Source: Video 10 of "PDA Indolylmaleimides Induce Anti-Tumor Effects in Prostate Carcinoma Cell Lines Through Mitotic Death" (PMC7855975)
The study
The authors compare two synthetic indolylmaleimide compounds, PDA-66 and PDA-377, on cultured prostate carcinoma cells: the human lines PC-3 and LNCaP and the canine line CT1258. Control cells receive only the solvent, DMSO.

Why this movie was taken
It is one of a set of live recordings of the three lines in solvent or in a PDA compound. The file carries no label for line or treatment. From the file order it is most likely PC-3 cells in 5 µM PDA-377, but this is unsure; another line, compound or dose is possible. Cells were seeded in 96-well plates, and the compound was added after 24 h. Single panel, greyscale transmitted light; no fluorescent marker is described, so grey levels do not report a specific molecule. One image every 15 min at 37°C and 5% CO2, 289 frames; the printed clock runs from 0 to 3 days (72 h). The scale bar is 250 µm.

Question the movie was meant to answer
How do the appearance, behaviour and number of the cells compare over three days in the given medium?

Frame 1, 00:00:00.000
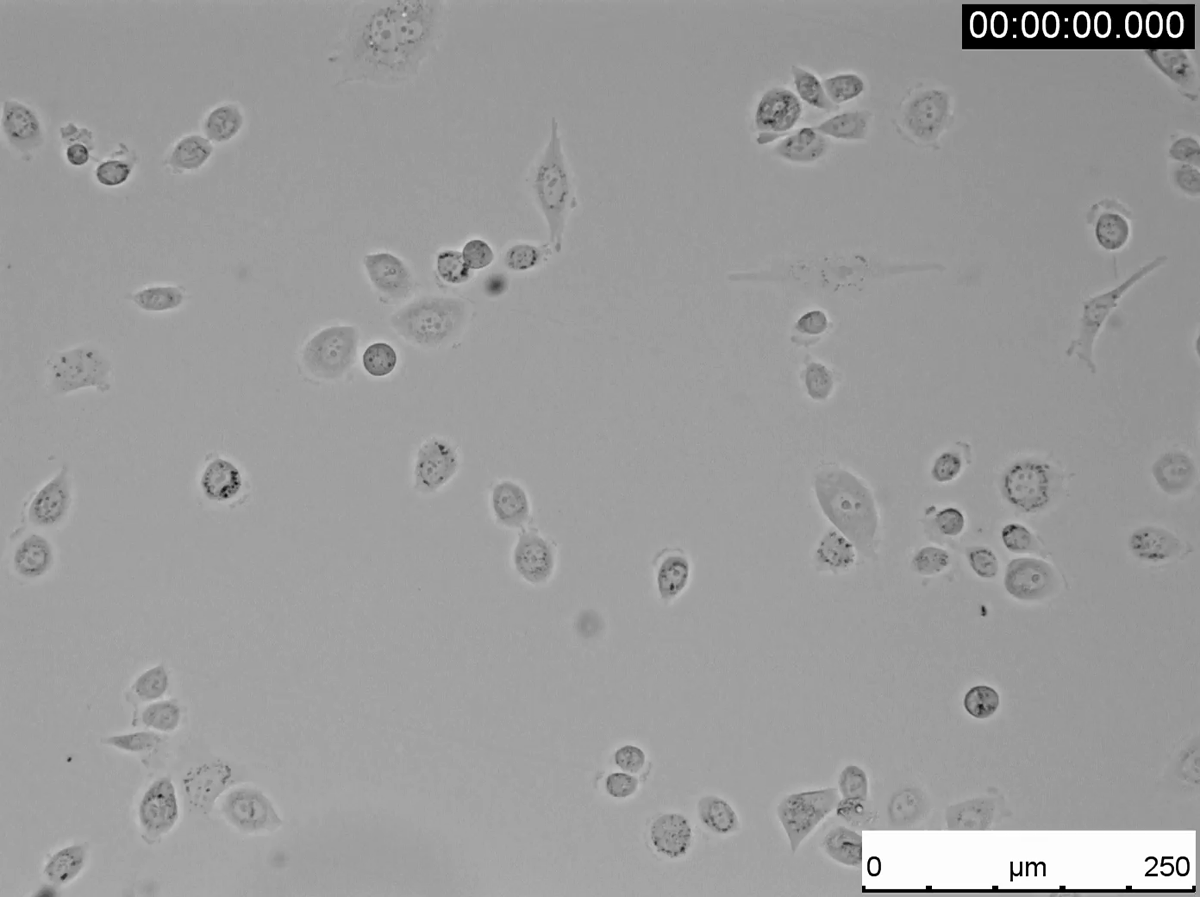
These are prostate carcinoma cells, probably human PC-3, growing as a sparse adherent culture. Such cells normally grip the plastic through integrin adhesions, push out actin-driven lamellipodia to crawl, and round up on a microtubule spindle to divide, so an untreated population should crowd the field over three days. These indolylmaleimides were modelled on a GSK-3 inhibitor, but in other work PDA-66 barely inhibited GSK-3β and instead destabilised microtubules (PMC3922486, PMC5085236); PDA-377 is less well characterised. The experiment asks whether the medium, possibly containing PDA-377, changes adhesion, motility, division or survival.

At this starting point the population is mostly attached and very mixed, with roughly 65 cells singly or in small clusters and ample free substrate. Some cells are spread thin, showing nuclei with distinct nucleoli; a few are spindle-shaped with long processes, and many are compact ovals ringed by a thin lamellar skirt, suggesting incomplete spreading a day after seeding. Dark granules crowd the cytoplasm of several cells, probably vesicles or lipid droplets, though unlabelled contrast cannot identify them. The few smooth, round cells could be mitotic, weakly attached or dying; one frame cannot decide. Small adjacent pairs may be recent daughters. Widespread death is not evident, so this serves as the baseline.

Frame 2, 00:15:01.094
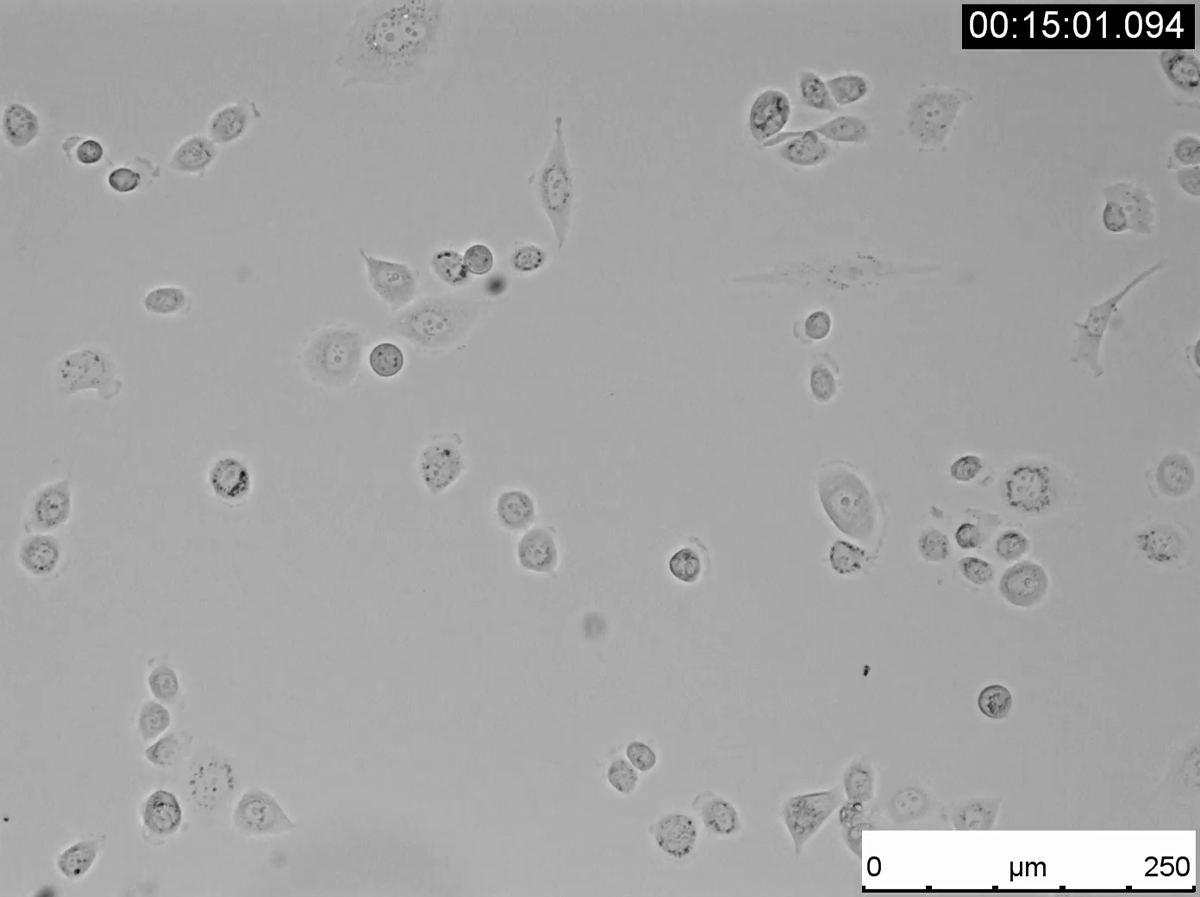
The cells are actively remodelling their actin edges while keeping their places, so protrusion and adhesion turnover are working at 15 minutes. The clearest case is the compact cell just above the spindle-shaped cell near the right border: its narrow skirt has become a broad, ruffled lamella on one side, probably through Arp2/3-driven actin assembly at new adhesions. Among the small cells at the left, a lamella has moved to another side of the body. A cell in the central cluster has drawn out a pointed process, while an isolated oval cell has become rounder but keeps a thin lamella. Front and rear are therefore not yet fixed, and there is little net travel beyond a small shift shared by the whole field.

The two smooth round cells remain round and undivided. Dark material inside one has rearranged, which fits mitosis but also moving vesicles. No division or death is visible, and this interval is too short to reveal a drug effect.

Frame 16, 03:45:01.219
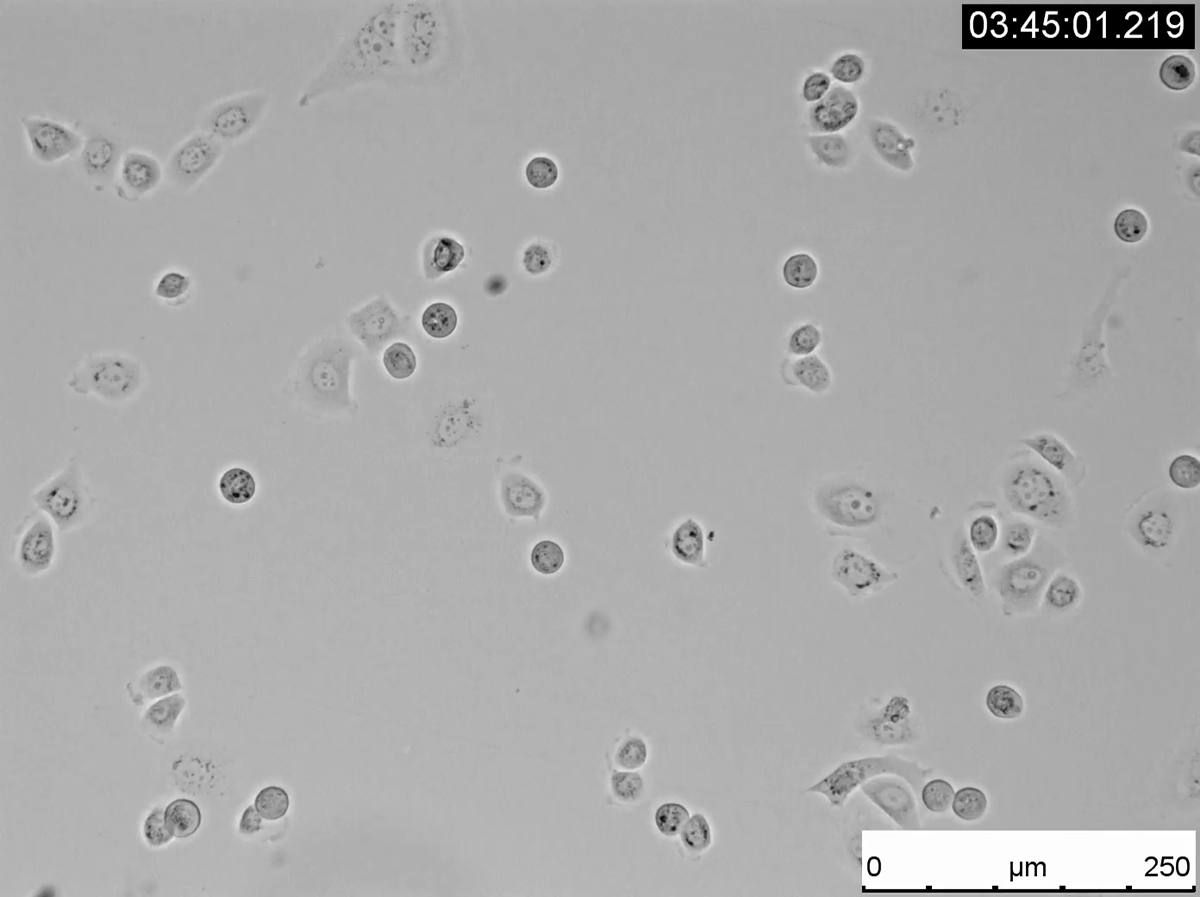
Several well-spread cells have withdrawn their adhesions and become smooth spheres, while others continue spreading, so this is not general detachment. The spindle-shaped cell in the upper centre, the very thin elongated cell to its right, and a flat cell in the central cluster each rounded up almost in place; the thin one went from fully stretched at 2:15 to a sphere at 2:30. Such speed fits mitotic entry, where RhoA-driven cortical tension and adhesion loss make room for a spindle. A round cell at the upper right border has a dark central mass, possibly a chromosome plate, but unlabelled contrast cannot confirm this.

No clear cytokinesis follows. The former ruffled cell above the right-hand spindle cell has stayed round for about two hours, and the two original round cells remain undivided. Mitotic delay, perhaps from microtubule disturbance, is plausible; weak attachment or early toxicity could also explain it. Meanwhile the small upper-left cells have flattened, showing that their adhesion machinery still works. In the central cluster, two touching cells now overlap so closely that cell-in-cell entry is possible but unproven.

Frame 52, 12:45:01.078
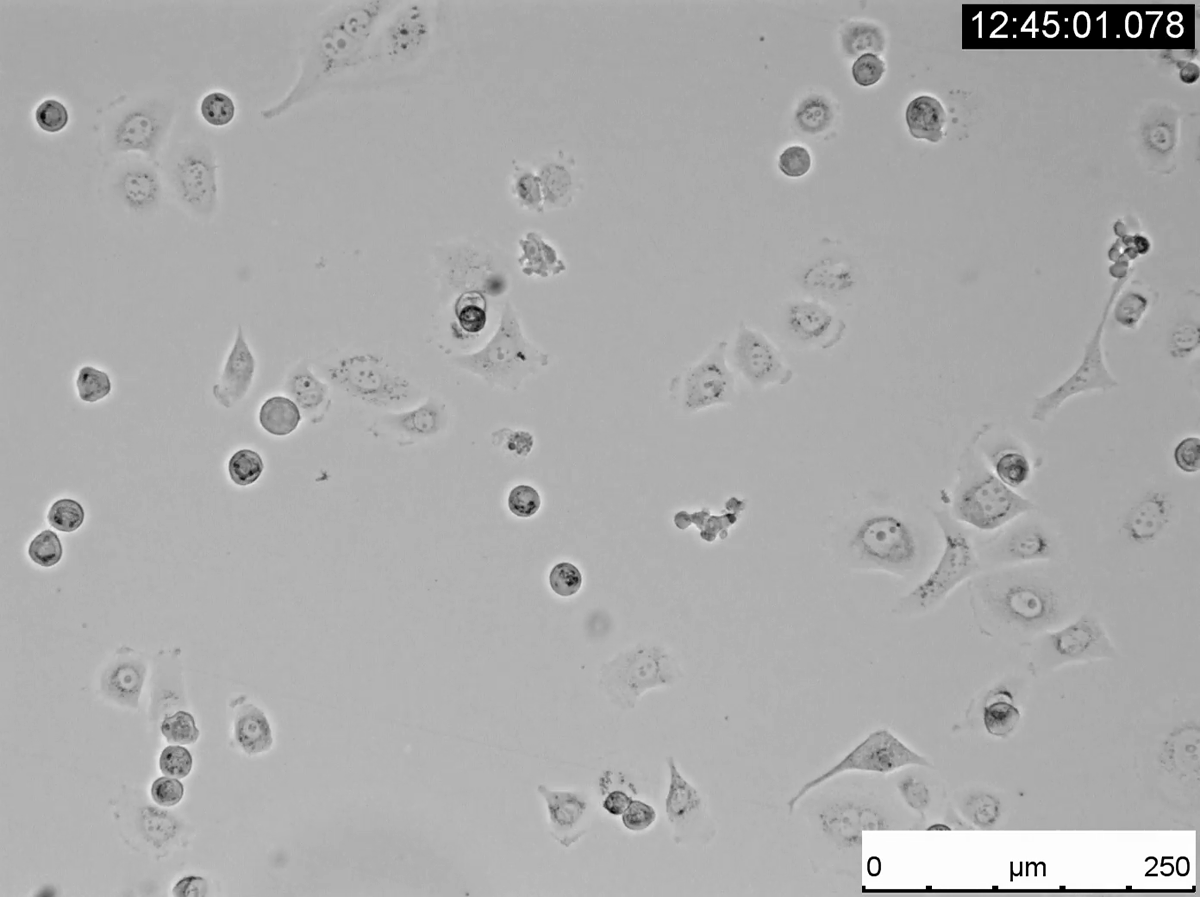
Rounded cells pile up over these nine hours, and the first exits run through violent blebbing. By 6:00 roughly a third of the population is spherical, which fits a prolonged mitotic arrest. The thin elongated cell that rounded at 2:30 beads at 6:00 and by 7:00 is two flat touching cells, so beading can be a form of division or slippage and is not itself death. The upper-centre spindle cell stays a sphere far longer, until 11:15, then blebs from 11:45 and is two flat neighbours by 12:45, about nine and a half hours after rounding.

Two more spheres have just beaded. The cell above the right-hand spindle cell is whole to 12:15 and fragmented at 12:45, and a mid-field cell that rounded by 4:45 turns lumpy and beads at the same time. Caspase-driven apoptosis after arrest could look alike, but the earlier recovery makes their fate open.

Rounding without cleavage also occurs. In the row of spheres beside the lower spindle cell, at least two spread again without visible doubling, through slippage or late attachment. A large flat cell left of centre rounds by 7:15 and remains undivided. Flat cells still crawl and change shape. Dark spheres capped by clear spaces could be engulfed cells or overlapping ones. Net growth is small.

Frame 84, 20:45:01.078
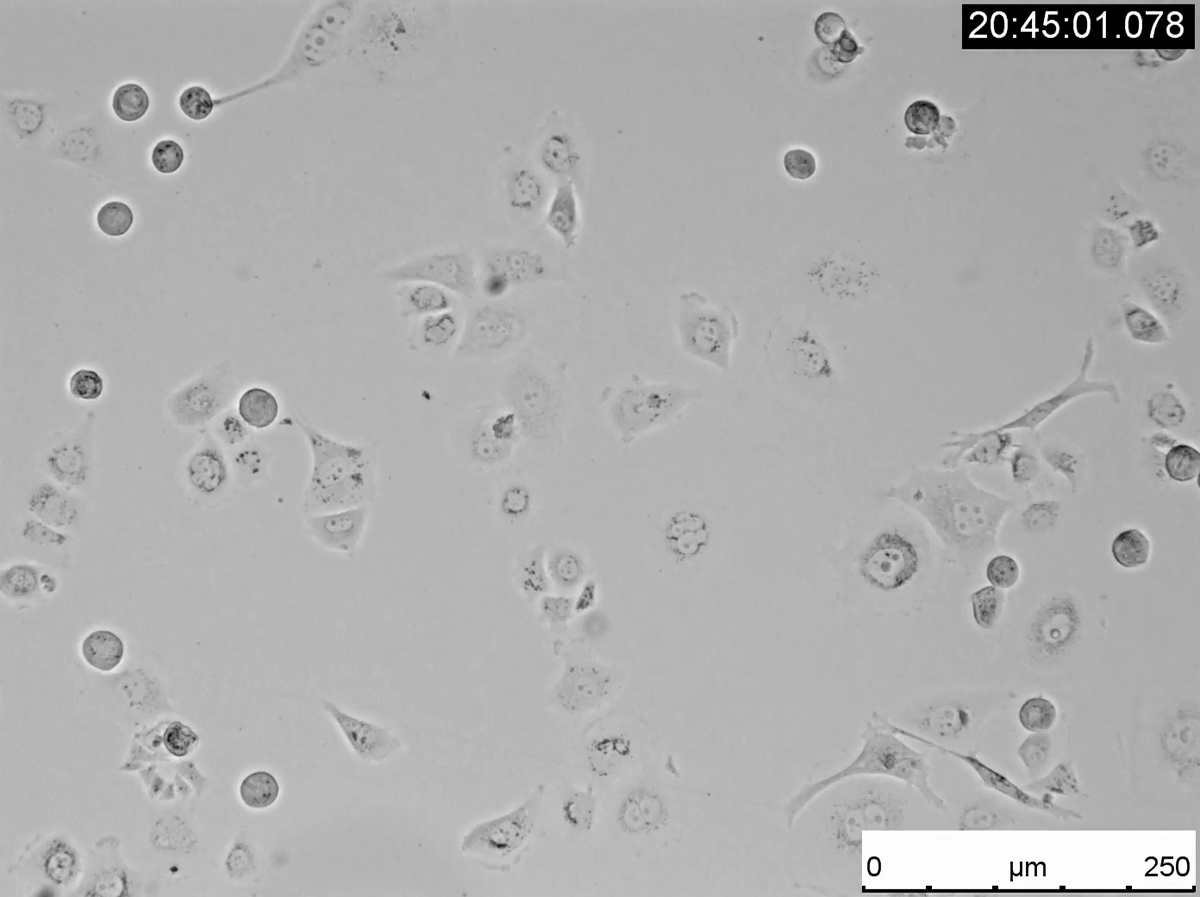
Most long-rounded cells now leave the rounded state by breaking into several bodies and re-spreading, so the beads of 12:45 were not apoptotic. The mid-field beaded cell condenses into two round bodies by 13:30, which merge again by 14:45 into one flat cell with a cluster of separate pale nuclear compartments. That fits failed cytokinesis or slippage with micronuclei. The two spheres below the central cluster, round for about twelve hours, instead become three and about four bodies by 13:15, all spread by 14:15; this resembles multipolar cleavage. A small beaded cell above the cluster keeps blebbing for hours and is flat only by 18:30.

A spindle defect would explain both patterns, but ploidy cannot be read here. Next to the large multi-nucleolated flat cell, a sphere with a dark central bar, probably chromosomes, shows no clear division. Death remains possible in the lower-left group, where three spheres break into many small, angular fragments.

The capped central sphere separates into two by 13:15, weakening the engulfment idea. One of them flattens; the other shows a dark plate at 15:15 and cleaves near 18:30 into two cells that are flat by 20:45, so a working spindle is still possible. Meanwhile two upper-left flat cells round between 18:00 and 19:30. More bodies are present, but many are undersized.

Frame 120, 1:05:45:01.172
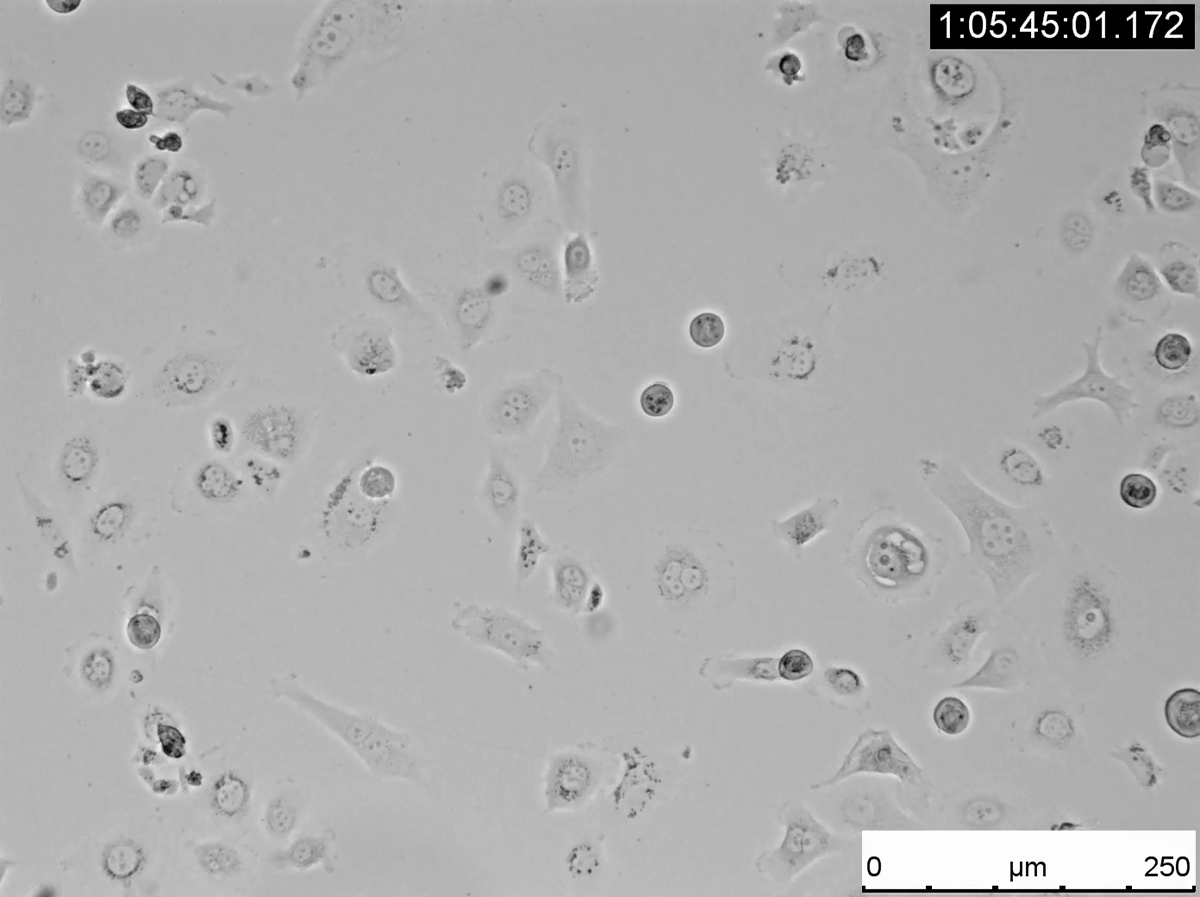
The cells keep cycling between rounding and re-spreading, so the block looks leaky rather than permanent. One flat cell in mid-field rounds by 22:00 and is still an undivided sphere more than seven hours later, and a second joins it by 1:01:45. At the right border an unusually large cell also rounds by 21:45 and stays round, perhaps because it is already polyploid.

Exit again runs mainly through blebbing: the large sphere left of centre, round for some sixteen hours, beads by 23:15 and is a flat cell by 1:01:15, fitting slippage or failed cleavage. The upper-left spheres diverge. One, round for about nine hours, cleaves cleanly into two by 1:02:45, and the daughters are flat by 1:03:45; then by 1:04:15 both contract into dark bodies, so probably these daughters die soon after division. The others break up between 1:04:15 and 1:05:15 and leave small flat cells.

The large perinuclear-granular cell beside the multi-nucleolated one swells clear vacuoles around its nucleus from about 1:02:00. Its touching neighbours had moved away, so fluid-filled endosomes or macropinosomes seem likelier than engulfment. Flat cells still polarise and crawl, so motility persists while division looks faulty.

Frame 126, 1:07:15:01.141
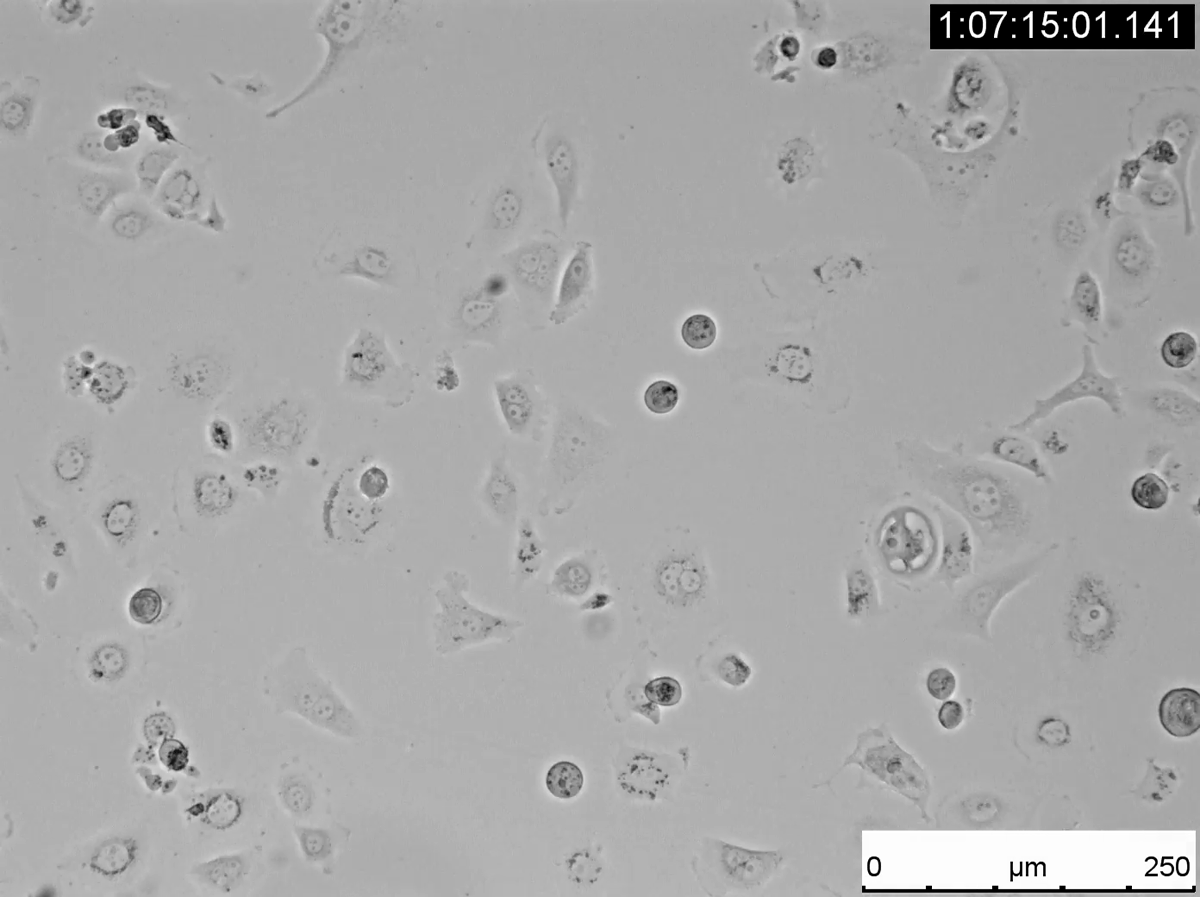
Another rounded cell builds a working division apparatus: the sphere above the lower right flat cells stays whole until 1:06:45, then is two touching round cells by 1:07:00, slightly unequal and not yet spread. This fits bipolar cleavage by an actomyosin ring, without the violent beading seen elsewhere, so any spindle block is incomplete. Mitotic entry also continues, as the flat cell beside the heavily granular lower-central cell rounds within about 15 minutes, by 1:06:30. Yet the mid-field sphere that rounded by 22:00 is undivided after nine hours, as is the giant one at the right border, so cells differ sharply in delay.

The vacuolated cell withdraws its lamella by 1:06:30 and re-spreads by 1:07:15, keeping its vacuoles. That brief contraction is probably not mitosis, so rounding alone is an unreliable marker of it. The small granular cell nearby crawls roughly 65 µm, so migration remains strong. Dark shrunken bodies persist at upper left, consistent with some death.

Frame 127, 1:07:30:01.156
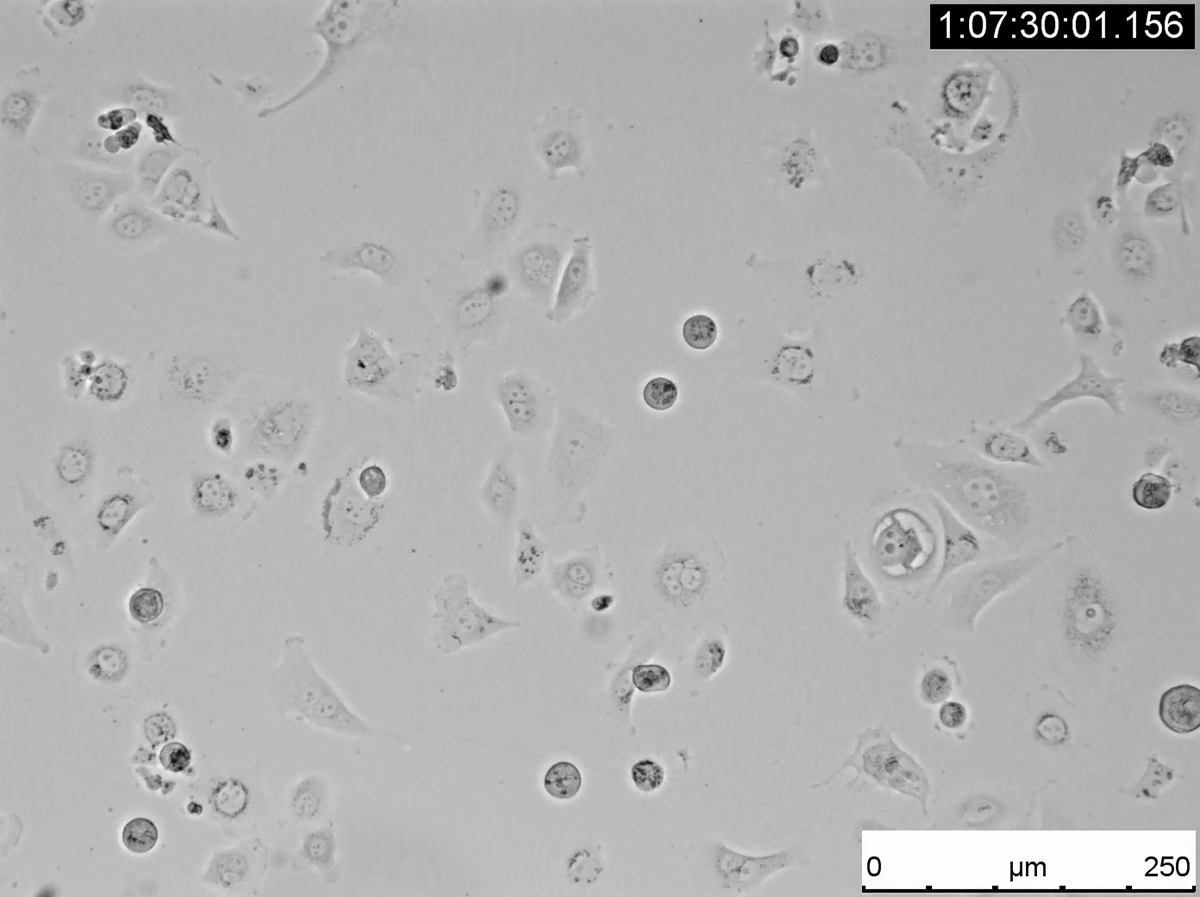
Two more cells have pulled in their adhesions within 15 minutes, so entry into the rounded state continues late on day two. The heavily granular lower-central cell is now a compact sphere, its perinuclear ring of granules scattered through the body, beside the neighbour that rounded earlier. A flat cell near the lower left border has also become a smooth sphere. This speed fits mitotic entry with RhoA-driven cortical contraction, although the vacuolated cell showed that brief rounding can be non-mitotic.

Exit takes two forms. The two probable daughters at lower right each begin to push out a thin, ruffled skirt, so they are regaining adhesion, which strengthens the reading of completed cleavage. By contrast, the upper sphere at the right border collapses into dark, irregular lobes. Violent blebbing before slippage or faulty cleavage is possible, as is apoptosis; later re-spreading would distinguish them. The long-delayed mid-field sphere and the giant right-border one remain undivided.

